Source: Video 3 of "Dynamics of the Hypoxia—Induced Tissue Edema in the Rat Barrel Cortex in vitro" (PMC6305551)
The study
The authors expose submerged 400 µm slices of barrel cortex from 16–23-day-old Wistar rats to oxygen-glucose deprivation (OGD), an ischemia-like condition, and use time-lapse imaging with field recordings to study tissue position and volume.

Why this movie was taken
It follows one slice in 3D. A grey microscope image is drawn as a sheet in X, Y, Z axes (µm); a line records tracked position, coloured by time. The paper cites Video 3 both for manual focusing on a CF488A-filled layer 4 neuron and for autofocusing on the slice surface; which method is shown here is unsure. Inset, top right: local field potential (LFP, mV) against time, with the colour scale and current time in minutes. Zero is the anoxic spreading depolarization (aSD). Dashed lines mark OGD, its wash, sucrose ("sucr", probably the hyperosmotic 150 mM sucrose test) and its wash. The clock runs from -11.2 to 55.8 min.

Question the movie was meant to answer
Does the tissue change position during the recording and, if so, in which directions and when relative to the marked events?

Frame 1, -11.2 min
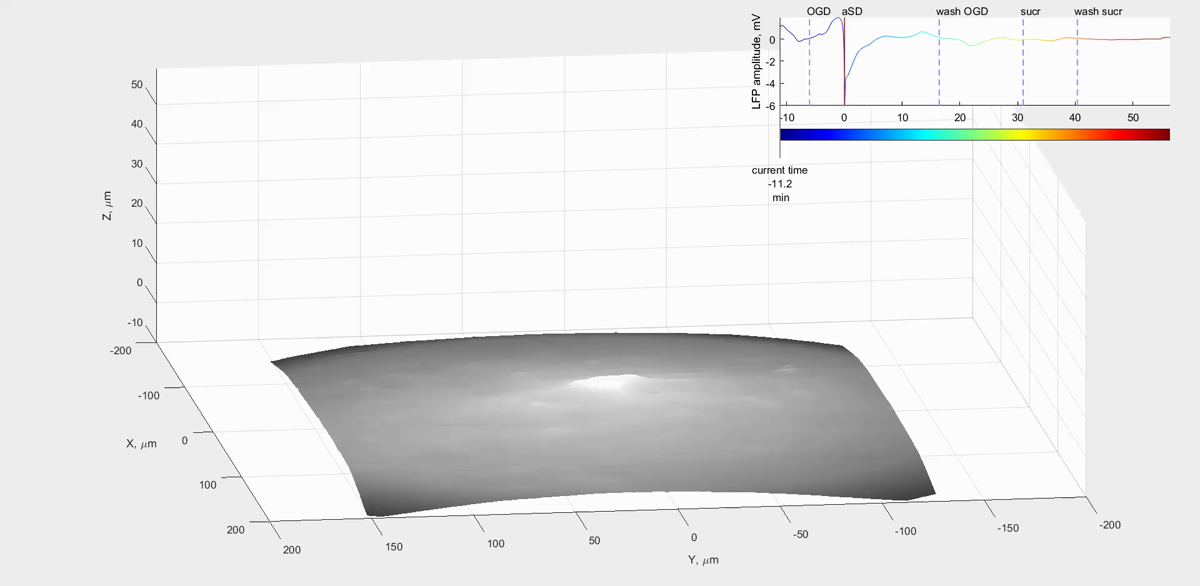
The tissue is a living slice of rat barrel cortex, still supplied with oxygen and glucose: the clock reads -11.2 min, about five minutes before OGD begins. Its neurons and astrocytes are packed around a narrow extracellular space. In healthy cortex, mitochondrial ATP drives the Na⁺/K⁺-ATPase, which holds Na⁺ out and K⁺ in, and so keeps water from following ions into the cells.

OGD will cut off that ATP supply. As pumps fail, K⁺ and glutamate are expected to build up outside the cells until they depolarize together in the anoxic spreading depolarization. The inset, which already plots the whole recording, marks this as an abrupt negative LFP shift of about 6 mV at time zero. Na⁺ and Cl⁻ entry should then draw in water, and a swelling slice resting on the chamber floor could carry its cells upward or sideways. Hyperosmotic sucrose later tests whether water can be drawn back out.

For now the slice sits at its starting position near the bottom of the Z range, with no displacement track visible. The bright peak is probably the dye-filled layer 4 neuron; the sheet's relief seems to follow image brightness, so its dome is not evidence of swelling.

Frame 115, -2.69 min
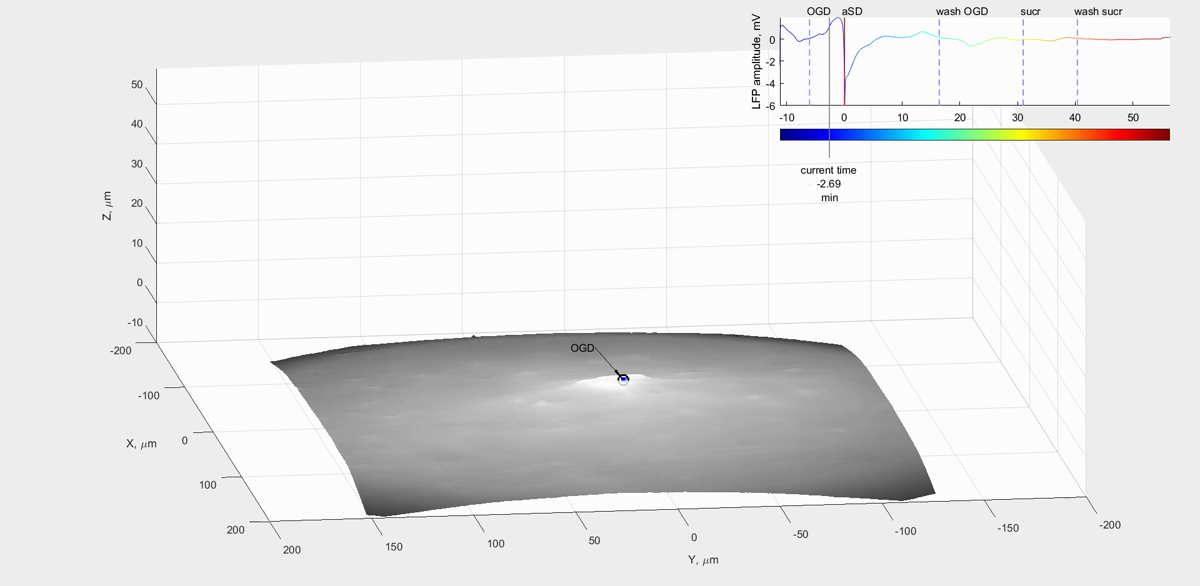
The slice has now been without oxygen and glucose for about three minutes, yet it still holds its place. The tracked point barely leaves its starting position, both in the five minutes before OGD and since. The steady baseline argues against mechanical drift, and the stillness after the switch shows that changing solution does not by itself visibly push the tissue.

The cells are probably living on reserves: residual oxygen while the bath exchanges, then phosphocreatine and glycogen. In other brain slices at this stage, falling ATP opens K-ATP channels and adenosine quiets synapses, while extracellular K⁺ creeps up. As long as the Na⁺/K⁺-ATPase nearly keeps pace, there is little net salt entry for water to follow, so any early cell swelling is too small to move the slice detectably.

The LFP has climbed to roughly +1 mV, with no collapse yet. This may reflect early ionic changes, but it began near +1 mV before OGD too, so baseline drift is also possible.

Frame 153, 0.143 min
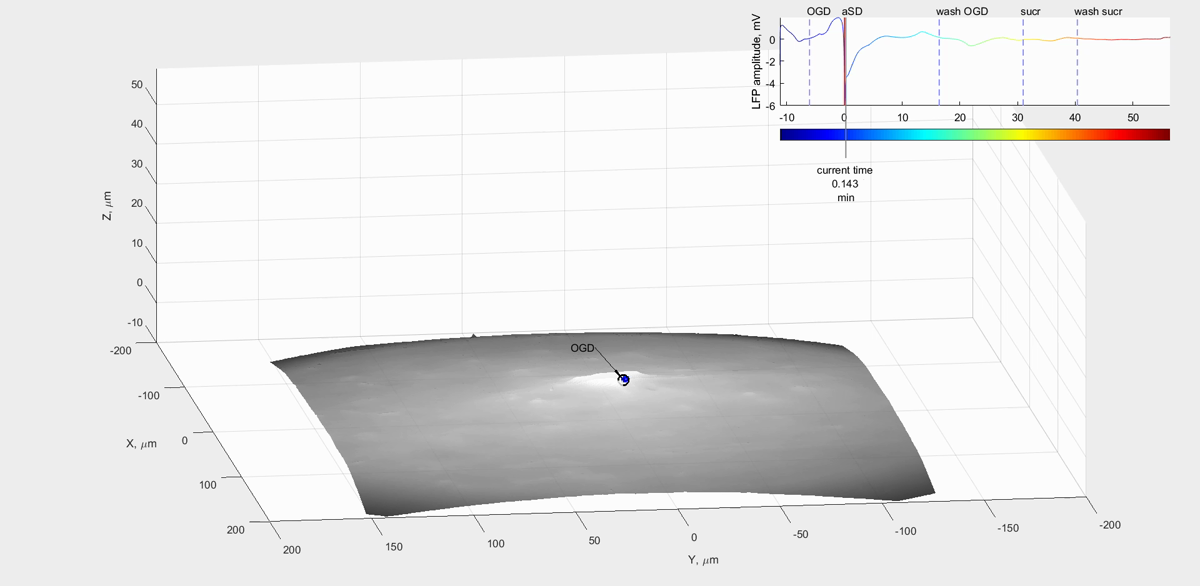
The slice shifts just as it reaches anoxic spreading depolarization, about six minutes after OGD began. After staying within 1-3 µm of its starting place, the tissue texture moves together by about 5 µm toward negative X in the half minute up to 0.143 min, near 12 µm/min. The sheet's edges hold level, so this is sideways motion, not lifting; X is foreshortened here, so the tracked point shows it only as a slight shift.

The move coincides with the electrical collapse: the LFP climbs to nearly +2 mV, then plunges at zero to roughly -5.5 mV and rebounds to about -3.5 mV within seconds. From other work, extracellular K⁺ and glutamate reach a level at which depolarization feeds itself: channels open, more K⁺ and glutamate escape, and the ATP-starved Na⁺/K⁺-ATPase cannot restore the gradients.

Neurons start to swell within seconds of such a depolarization [PMC8536653], so Na⁺, Cl⁻ and water are probably entering cells now. Uneven swelling as the wave crosses the slice could push this site sideways. One field cannot show that, and a mechanical release of the slice remains possible.

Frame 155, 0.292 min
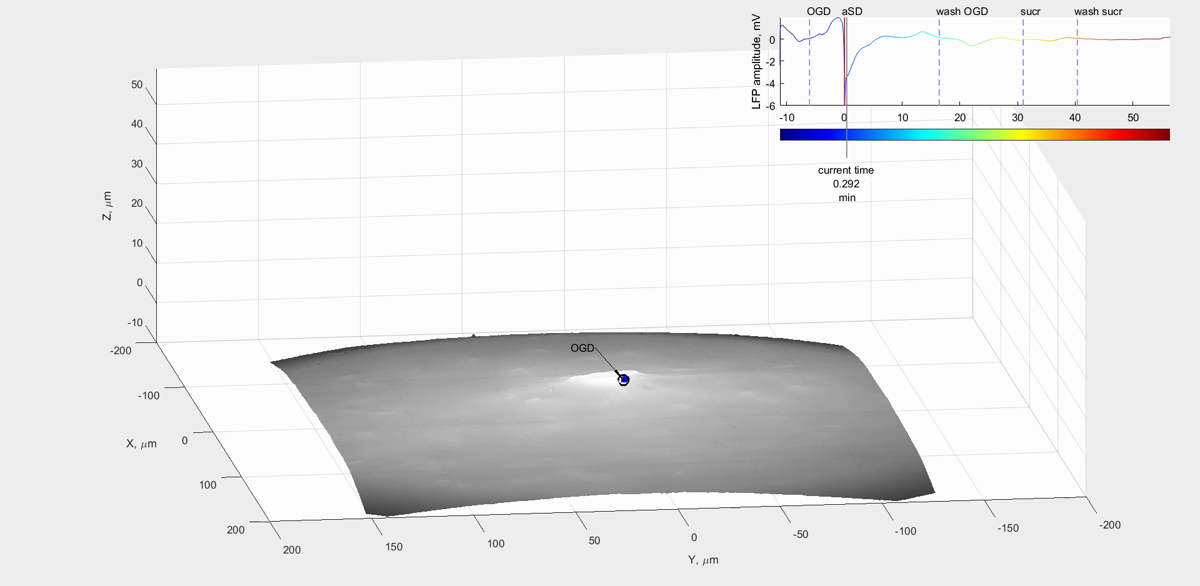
The slice is still moving 18 seconds after anoxic spreading depolarization. In the nine seconds since the last frame its texture shifts another 1-2 µm toward negative X, making about 7 µm since the collapse began. It barely moves along Y, and the sheet's edges stay level. The tracked point looks almost still because X is foreshortened, but the texture shifts together across the field, which tracking jitter at one site would not produce.

Tissue displacement and loss of electrical gradients therefore start together here, within the frame spacing. Depolarized neurons are probably taking up Na⁺ and Cl⁻, with water following, while astrocytes swell as they take up K⁺. Some of that water can come from the narrow extracellular space, which shrinks as ischaemic cells swell [PMC11163777]. Such a transfer swells cells without adding volume to the slice, but it may redistribute tissue if some regions swell before others. Salt and water from the bath could add volume already. The movie tracks position, not cell volume, so it cannot divide the shift between these.

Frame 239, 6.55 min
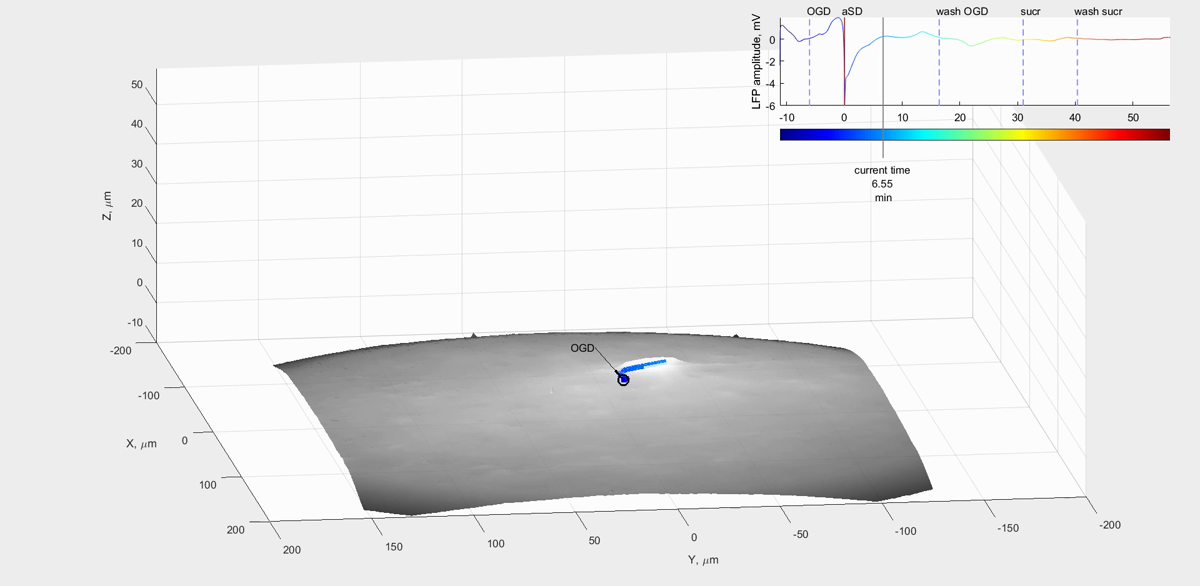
The slice is now moving steadily in two directions, probably because water has begun entering it from the bath and adding volume. The shift toward negative X that began with anoxic spreading depolarization continues at about 4-5 µm/min. From a little over a minute the site also slides toward negative Y, reaching about 5 µm/min after 3 min. By 6.55 min it has moved roughly 35 µm along X and 25 µm along Y. The sheet's edges hold their level, so the track's slant is an X shift, not a rise. The bright feature and surrounding texture travel with it, so cells are being carried.

After the still baseline, an onset tied to the LFP collapse makes simple drift unlikely. With pumps starved, cells probably keep gaining Na⁺, Cl⁻ and water. In other submerged cortical slices, edema and massive tissue shifts likewise begin after this depolarization [PMC7643106]. Expansion away from better-anchored tissue could move this site, though slipping is also possible.

Meanwhile the LFP returns from about -3.5 mV to near zero. OGD continues, so this probably reflects fading voltage differences across depolarized tissue more than recovery of ion gradients.

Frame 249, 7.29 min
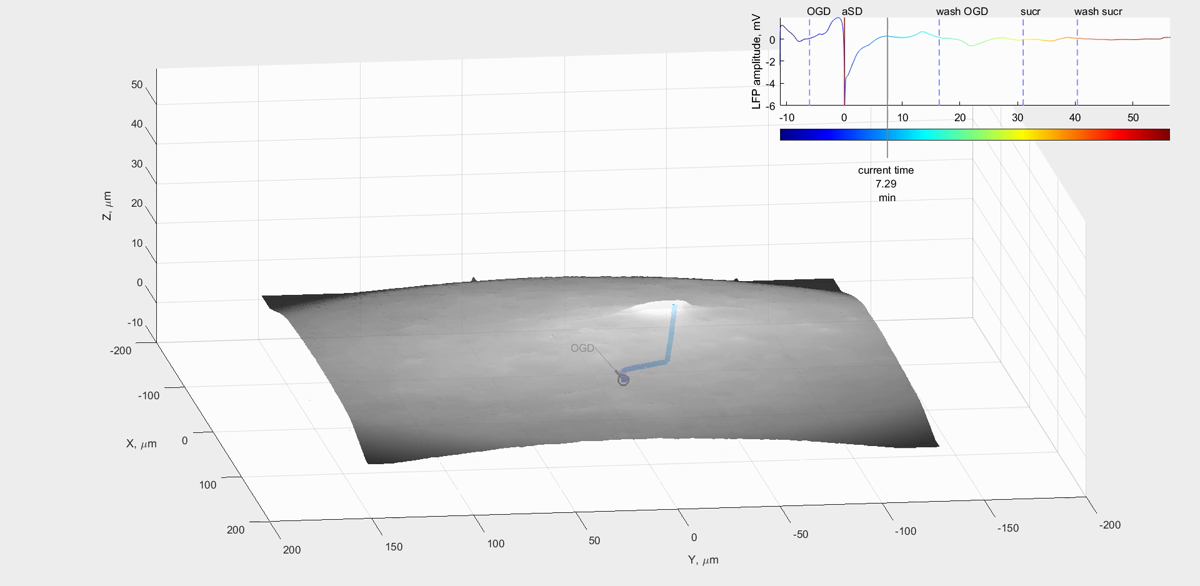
The slice is now lifting as well as sliding, as expected if water-loaded tissue on a solid floor expands toward the free bath. The tracked site rises about 15 µm in Z, starting slightly by 6.7 min and then climbing at roughly 20 µm/min. It also keeps moving toward negative Y by a few micrometres, near its earlier pace. The sheet lifts clear of the floor and covers the earlier track, so this is a real Z component, not an X shift.

The LFP stays flat near zero, so no new electrical event triggers the rise. With OGD continuing, cells probably keep gaining Na⁺, Cl⁻ and water down gradients that stalled pumps cannot restore. If the slice base stays fixed, 15 µm would mean at least about 4% thickening of a 400 µm slice; curling or lifting off the floor could also contribute.

The sharp bend may overstate the onset: Z comes from focusing, so a late refocus could compress a slower, earlier rise.

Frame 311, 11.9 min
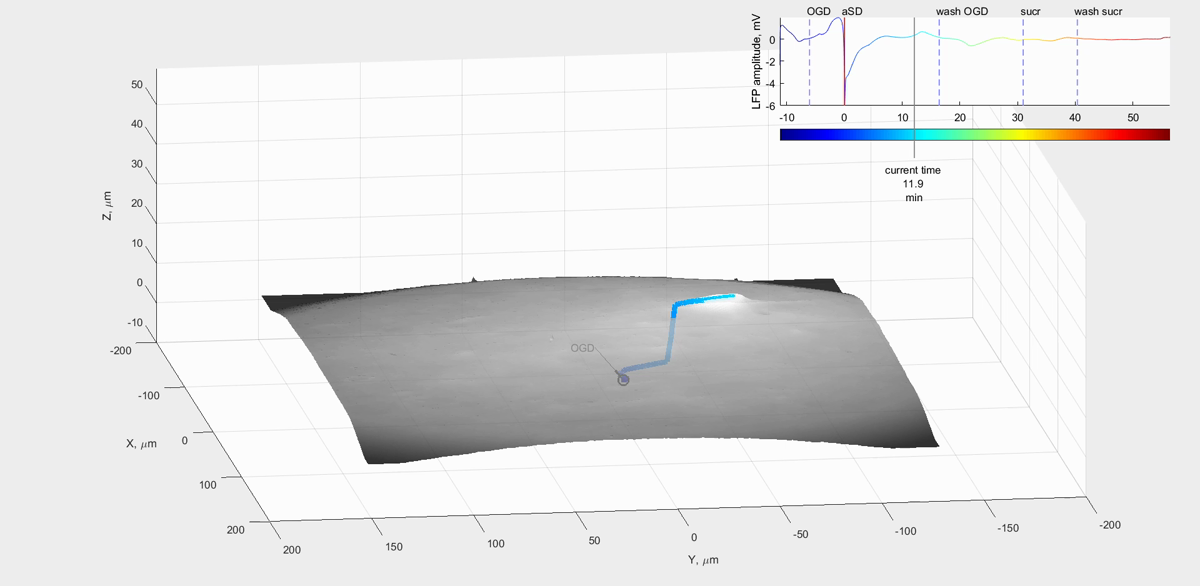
The slice keeps sliding without slowing, which suggests the swelling is still far from a new balance while OGD continues. Between 7.29 and 11.9 min the bright feature and its tracked site move roughly 30 µm further toward negative Y, at 6-7 µm/min, and about 10-15 µm toward negative X. The tissue also deforms: texture further toward negative Y travels faster, so neighbouring features separate along Y by roughly 0.3% per minute, with a slight rotation. Before OGD no such stretch was measurable. Stretching favours expanding tissue over a slice that merely slips, although slipping may add to the motion. In similar slices edema enlarges tissue volume by about 1% per minute [PMC7643106], which would be about 0.3% per minute along each axis if even.

Depolarized cells with failed pumps should keep gaining Na⁺, Cl⁻ and water, because trapped anions go on drawing ions inward (Donnan swelling).

The sheet's edges hold their level, so there is no further resolved Z rise. This abrupt step and plateau strengthens the refocusing explanation: my 20 µm/min climb probably reflects when focus was corrected, not tissue speed, and slower lifting now could go unrecorded. The LFP remains close to zero.

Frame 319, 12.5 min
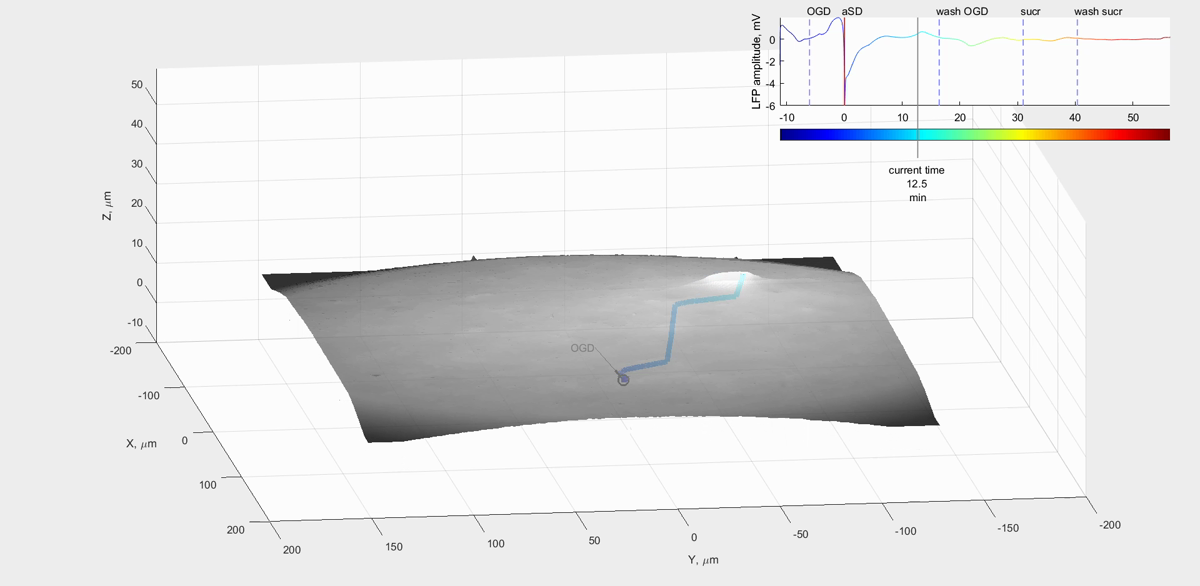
The slice is rising again, a second lift consistent with swelling that continues while energy is still withheld. Between 11.9 and 12.5 min the tracked site and the sheet's edges climb together by about 5 µm. Total elevation is now roughly 20 µm, while the slide toward negative Y adds only a few micrometres at near its earlier pace.

The rise is spread over several samples, but at about 8 µm/min after minutes of level Z it probably shows focus catching up with slower lifting. The bright feature, probably the filled neuron, becomes more prominent as Z changes, as if returning to focus. Averaged over the plateau, the lift is nearer 1 µm/min, a plausible pace for tissue still taking up salt and water through depolarized membranes. Curling or detachment could also raise the site.

The LFP shows only a slow change of under 1 mV, so no second depolarization accompanies the lift. OGD wash is about four minutes away.

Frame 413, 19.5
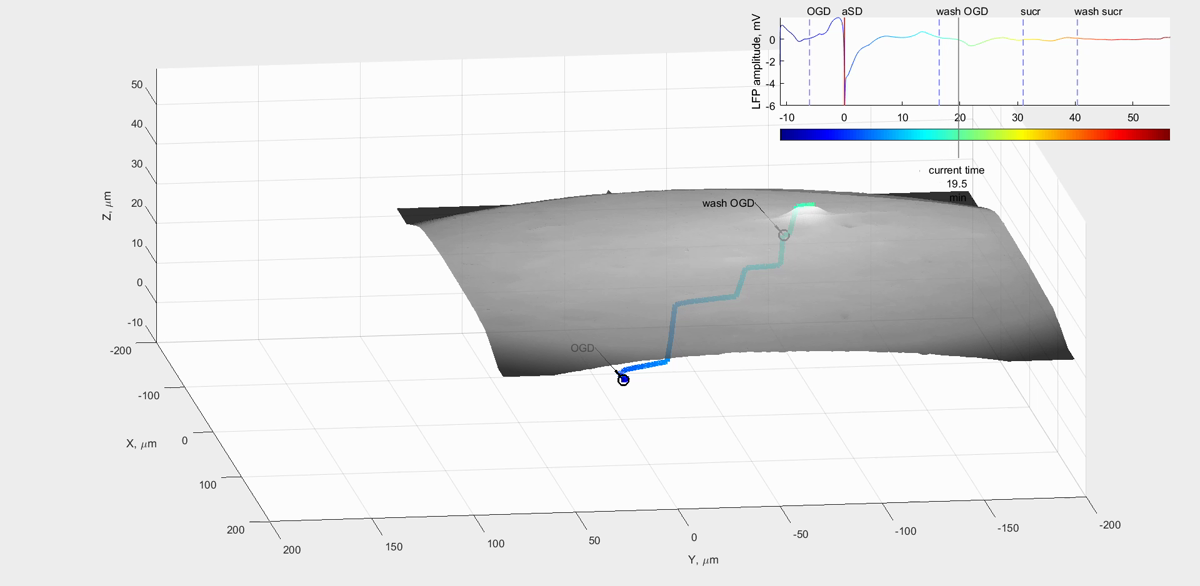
The slice keeps lifting and sliding after OGD wash begins at about 16.4 min, so returning oxygen and glucose does not promptly reverse the displacement. The site slides about 15 µm toward negative Y by 14.7 min, then rises roughly 7 µm before wash. It gains another 7 µm or so by 17.7 min, bringing the total rise near 35 µm, then slides on at about 4-5 µm/min. Each height step lasts about 0.7 min whether it is 7 or 14 µm, which again suggests periodic refocusing. The imaged field also jumps toward negative Y before wash, while the bright feature barely moves; this is probably recentring, not a lurch of the slice.

Part of the delay may be solution exchange and diffusion into the slice. But after about 22 minutes of OGD, cells have probably lost so much ATP and taken on so much Na⁺ and Cl⁻ that restarted pumps cannot quickly expel the load. In other slices, prolonged depolarization also causes lasting membrane and mitochondrial damage. The LFP drifts gently down toward zero, too small a change to show recovery.

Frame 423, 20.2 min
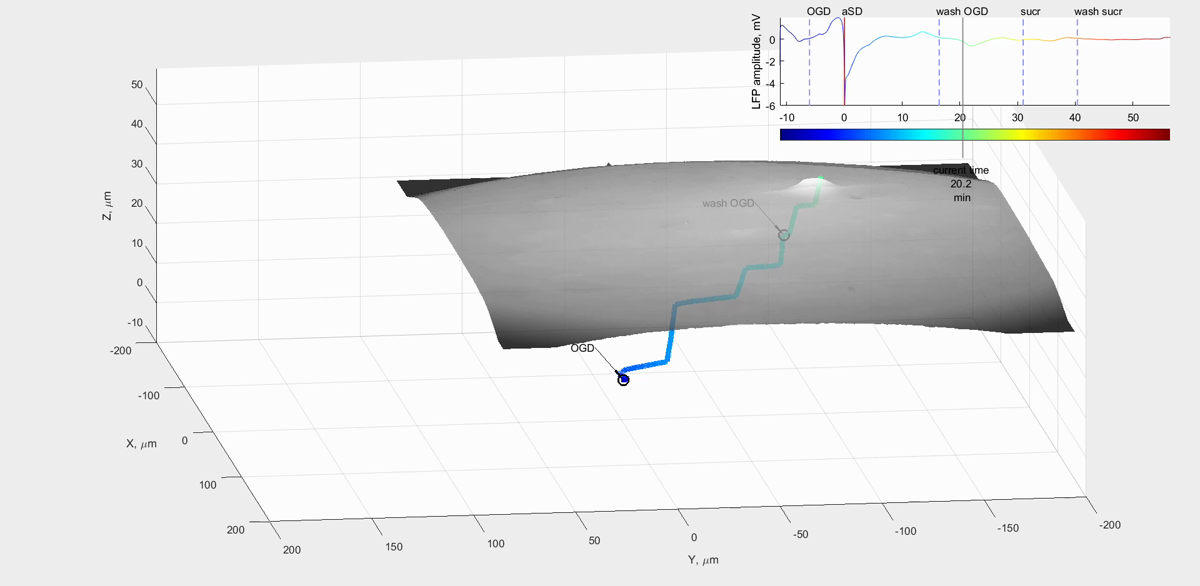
The slice is still gaining height nearly four minutes into OGD wash, so restored supply has not yet stopped whatever is expanding or lifting it. From 19.5 to 20.2 min the tracked site and sheet rise together by about 7 µm in an even climb, bringing the total to roughly 42 µm, while the slide toward negative Y adds only a few micrometres.

The climb itself, about 10 µm/min, probably again reflects refocusing. Averaged since the last lift ended at 17.7 min, the rise is nearer 3 µm/min, faster than the 1 µm/min seen earlier in OGD. With so few steps, this shows no slowing but cannot establish acceleration. Averaged since anoxic spreading depolarization, it is about 2 µm/min, close to the surface rise reported for edema in similar slices [PMC7643106].

Swelling probably persists because damaged membranes leak Na⁺ faster than recovering pumps remove it, while trapped anions and perhaps lactate hold water inside. If the base stays fixed, 42 µm means about 10% thickening; curling could contribute. The LFP is just starting a dip of under 1 mV, too small to suggest another depolarization.

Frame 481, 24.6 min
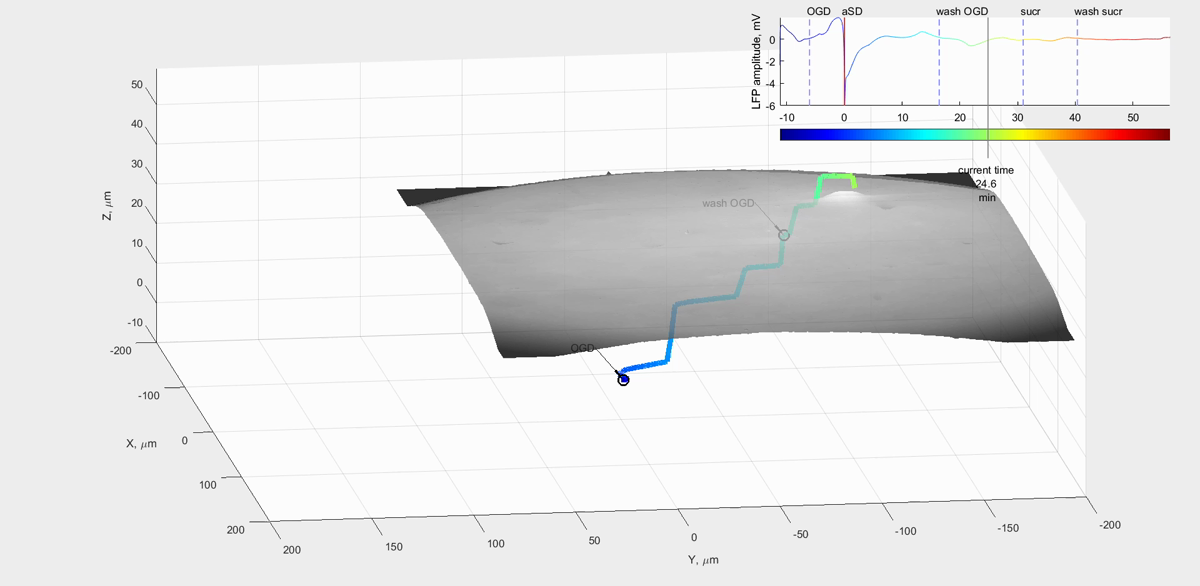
The slice has stopped lifting and now dips for the first time, about seven minutes into OGD wash, while still sliding more slowly. The tracked site gains perhaps another micrometre by 21 min, then holds its height while it and the bright feature move roughly 15 µm toward negative Y. That is nearer 3.5-4 µm/min than the 6-7 µm/min seen during OGD, and the earlier drift toward negative X has ceased. Between about 24.1 and 24.6 min the site and the sheet's edges drop together by about 2-3 µm.

The easing slide may mean that water influx is falling, as recovering pumps offset some of the leak or as the ion gradients that drove swelling run down. The drop may mean that some cells have recovered enough ATP to pump out Na⁺, letting Cl⁻ and water follow, so the tissue begins to thin. It is small against the 42 µm or so gained, however, and could instead be a focus correction after overshooting, or the slice settling. The continued slide argues against a general reversal: swelling may persist elsewhere, or the slice may be creeping as partly detached tissue.

The LFP dip of under 1 mV bottoms near 22 min and is recovering, but so small a change cannot show restored cell function.

